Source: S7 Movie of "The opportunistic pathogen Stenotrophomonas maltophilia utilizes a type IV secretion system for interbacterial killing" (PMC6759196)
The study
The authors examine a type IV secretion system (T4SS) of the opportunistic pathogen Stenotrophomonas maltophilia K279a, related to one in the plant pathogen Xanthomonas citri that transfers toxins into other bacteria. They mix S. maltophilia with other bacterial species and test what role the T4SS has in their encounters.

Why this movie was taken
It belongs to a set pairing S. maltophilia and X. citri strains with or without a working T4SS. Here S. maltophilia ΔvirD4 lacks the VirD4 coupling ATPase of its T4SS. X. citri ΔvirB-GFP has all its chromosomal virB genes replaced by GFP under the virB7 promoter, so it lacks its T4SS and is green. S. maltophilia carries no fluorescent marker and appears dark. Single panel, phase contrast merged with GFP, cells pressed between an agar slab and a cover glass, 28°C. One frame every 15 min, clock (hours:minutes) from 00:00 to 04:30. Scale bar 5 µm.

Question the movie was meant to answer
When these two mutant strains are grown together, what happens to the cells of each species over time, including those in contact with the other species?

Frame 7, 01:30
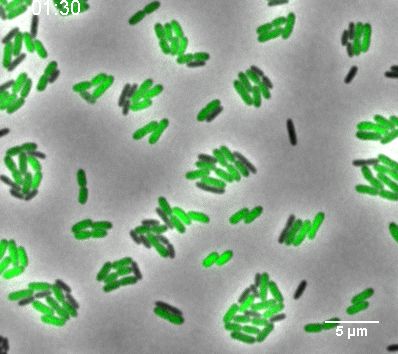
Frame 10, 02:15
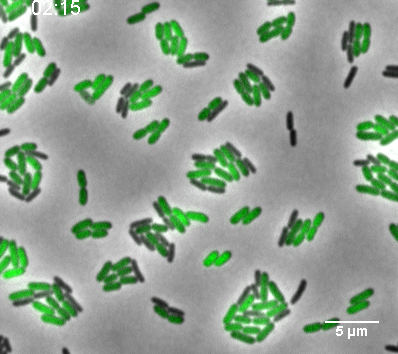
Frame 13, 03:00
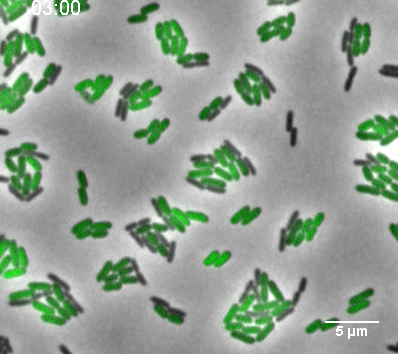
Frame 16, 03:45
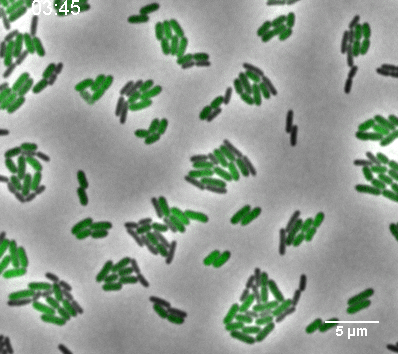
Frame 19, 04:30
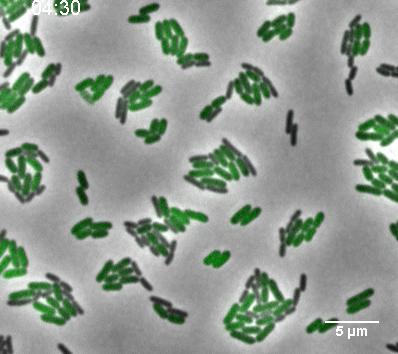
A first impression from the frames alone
X. citri stops enlarging abruptly and field-wide, before S. maltophilia slows. X. citri enlarges quickly up to 01:30, then almost stops with or without S. maltophilia contact. S. maltophilia keeps lengthening and slows only from about 02:15. One shared shortage or stress would have to reach X. citri's threshold first (oxygen, a preferred nutrient, light dose), or S. maltophilia could release a diffusible growth inhibitor or deplete something X. citri needs. Stalling of untouched cells rules out contact as the direct trigger, but untouched cells still share the agar with S. maltophilia. The order of arrest is seen; every cause is inference. It matters because a competition that looks neutral for survival could still be unequal for growth.

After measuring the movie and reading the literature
One bacterium stops growing before its neighbour slows
About an hour and a half into this movie all nine Xanthomonas groups measured away from the other species stopped enlarging almost together, while the three Stenotrophomonas lineages measured kept growing and slowed gradually; the cause is untested, and something shared running out in the sealed slide is the likeliest guess.

What would settle the cause is missing: no movie in this set shows either species alone, and oxygen was not measured. One available comparison, S9, also came out against the simplest explanation. What follows is therefore a solid observation with an untested cause.

In S7, neither species has a working T4SS. By phase area, nine X. citri groups free of S. maltophilia enlarge by about 6-9 % per 15 minutes until 01:15, 5.8 % in the next interval and then 0.4 %. All nine break at 1.40-1.52 h, and other thresholds move this little. Mixed groups agree in seven of ten; in three the green area continues to rise while the dark area stalls, which may be misclassified pixels. Three of three S. maltophilia lineages break later, at 1.69-2.34 h, and enlarge through the same frames, so focus, splicing or segmentation drift is unlikely. They do begin to slow in the interval where X. citri stops, earlier than the first reader said.

In S8, eight of eight X. citri groups stop at 2.35-2.59 h. Five of six S. maltophilia lineages slow later and continue at about 0.2 /h; the sixth breaks at 1.53 h. In S6, three X. citri groups slow near 2 h, less sharply, while five of five S. maltophilia lineages continue; two of these begin slowing at about the same time as X. citri. In S9 none of four X. citri groups stops, although all slow mildly.

The cells sat on a sealed 1 mm slab. A rough budget with assumed respiration exhausts its oxygen in about 0.6-1.9 h with bulk carbon hardly touched. I give a shared slab limit 0.6 and oxygen 0.4. S9, with as much or more local coverage, is unexplained; whole-spot load or distance from the edge would have to differ. A specific nutrient is the main rival. S9 also speaks against an S. maltophilia inhibitor, while the lack of arrest in S13 is compatible with one; neither is a matched control. A fixed light dose fits poorly, since S7 and S8 bleach similarly but stop 0.9 h apart, yet exposures are not reported.

Fig 2D shows stills spanning the stop, but the paper neither mentions nor plots it; Fig 5 concerns E. coli doubling times. The nearest opened paper warns of oxygen decline in sealed pads. What remains new is the unequal response of these two species, counted in a few fields. It is also a practical caution: lysis was scored to 300 min, and in S7 the X. citri groups counted here had stopped enlarging well before that.

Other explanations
- A specific nutrient runs out (amino acid, 3 µM iron, uracil, thiamine) and S. maltophilia shifts to another source: about 0.2. For: abrupt in X. citri, partial in S. maltophilia. Against: S9 does not stop. The bulk-carbon budget does not address trace nutrients.
- Diffusible inhibitor from, or depletion by, S. maltophilia: about 0.12. For: 4 of 4 X. citri groups in S13, without S. maltophilia, do not stop, but strain, density and frame interval differ. Against: S9 has more S. maltophilia area (7,056 px against 3,023 px at frame 1) and 0 of 4 stop. S9 S. maltophilia is wild type and S7's is ΔvirD4, so not a matched test.
- Light dose: about 0.08. Against: post-stop GFP loss is similar per frame in S7 (7 %) and S8 (9 %) at the same interval, but X. citri breaks 0.9 h later in S8, and not in S9. Exposure is not reported in the passages read and X. citri strains differ; not excluded.
- Contact or T4SS as the trigger: about 0.01; 9 of 9 groups without S. maltophilia stop and both strains lack a working T4SS.
- Measurement artefact: about 0.01, see observation details.

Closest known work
Nearest opened: PMC3073907. It states that oxygen gradually declines in sealed agar-pad mounts and may affect growth of aerobic cells. Same: the chamber and the suspected limit. Left as new: the measured stop, and that X. citri and S. maltophilia respond unequally in one field.
- PMC6759196 (opened; source): same movie; lysis only.
- PMC3607599 (opened): air-containing pad chamber so that oxygen does not limit B. subtilis; one species.
- PMC13543884 (opened): pad protocol requiring adequate oxygen; B. subtilis and phage.
- PMC7286519 (opened): same laboratory, X. citri on thick slabs; casamino-acid-depleted medium greatly reduces growth speed, so nutrients can limit X. citri there. No sudden stop and no S. maltophilia comparison in passages read.
- PMC7464135 (abstract only): terminal oxidase type decides competition at low oxygen in Paracoccus.
- PMC11445780 (abstract only): species interactions on agarose pads; other species.

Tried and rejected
- Whole-field colour split: too noisy for S. maltophilia (-14 to +16 % steps); its flattening of total green area after frame 7 is only a coarse check.
- Otsu split within mixed groups: noisy per frame (median green even -2.5 to 4.5 % after the stop); used over 5-6 frame spans only, and 3 of 10 groups disagree.
- Summed cell length: falls when daughters slide side by side; area used.
- A check failed; the bleaching part of a check crashed and was redone as a check.
- GFP fall after the stop (about 7 % per frame) as a sign of oxygen loss: rejected, since bleaching with stopped synthesis gives the same, and display values are clipped.
- Distance to S. maltophilia as predictor: small range, no effect seen.
- S13 and S14 as clean controls: strain, partner, density and interval differ; S13 rates jitter; the S14 X. citri group was unresolved and then merged.
- Late S9 S. maltophilia: groups merge.

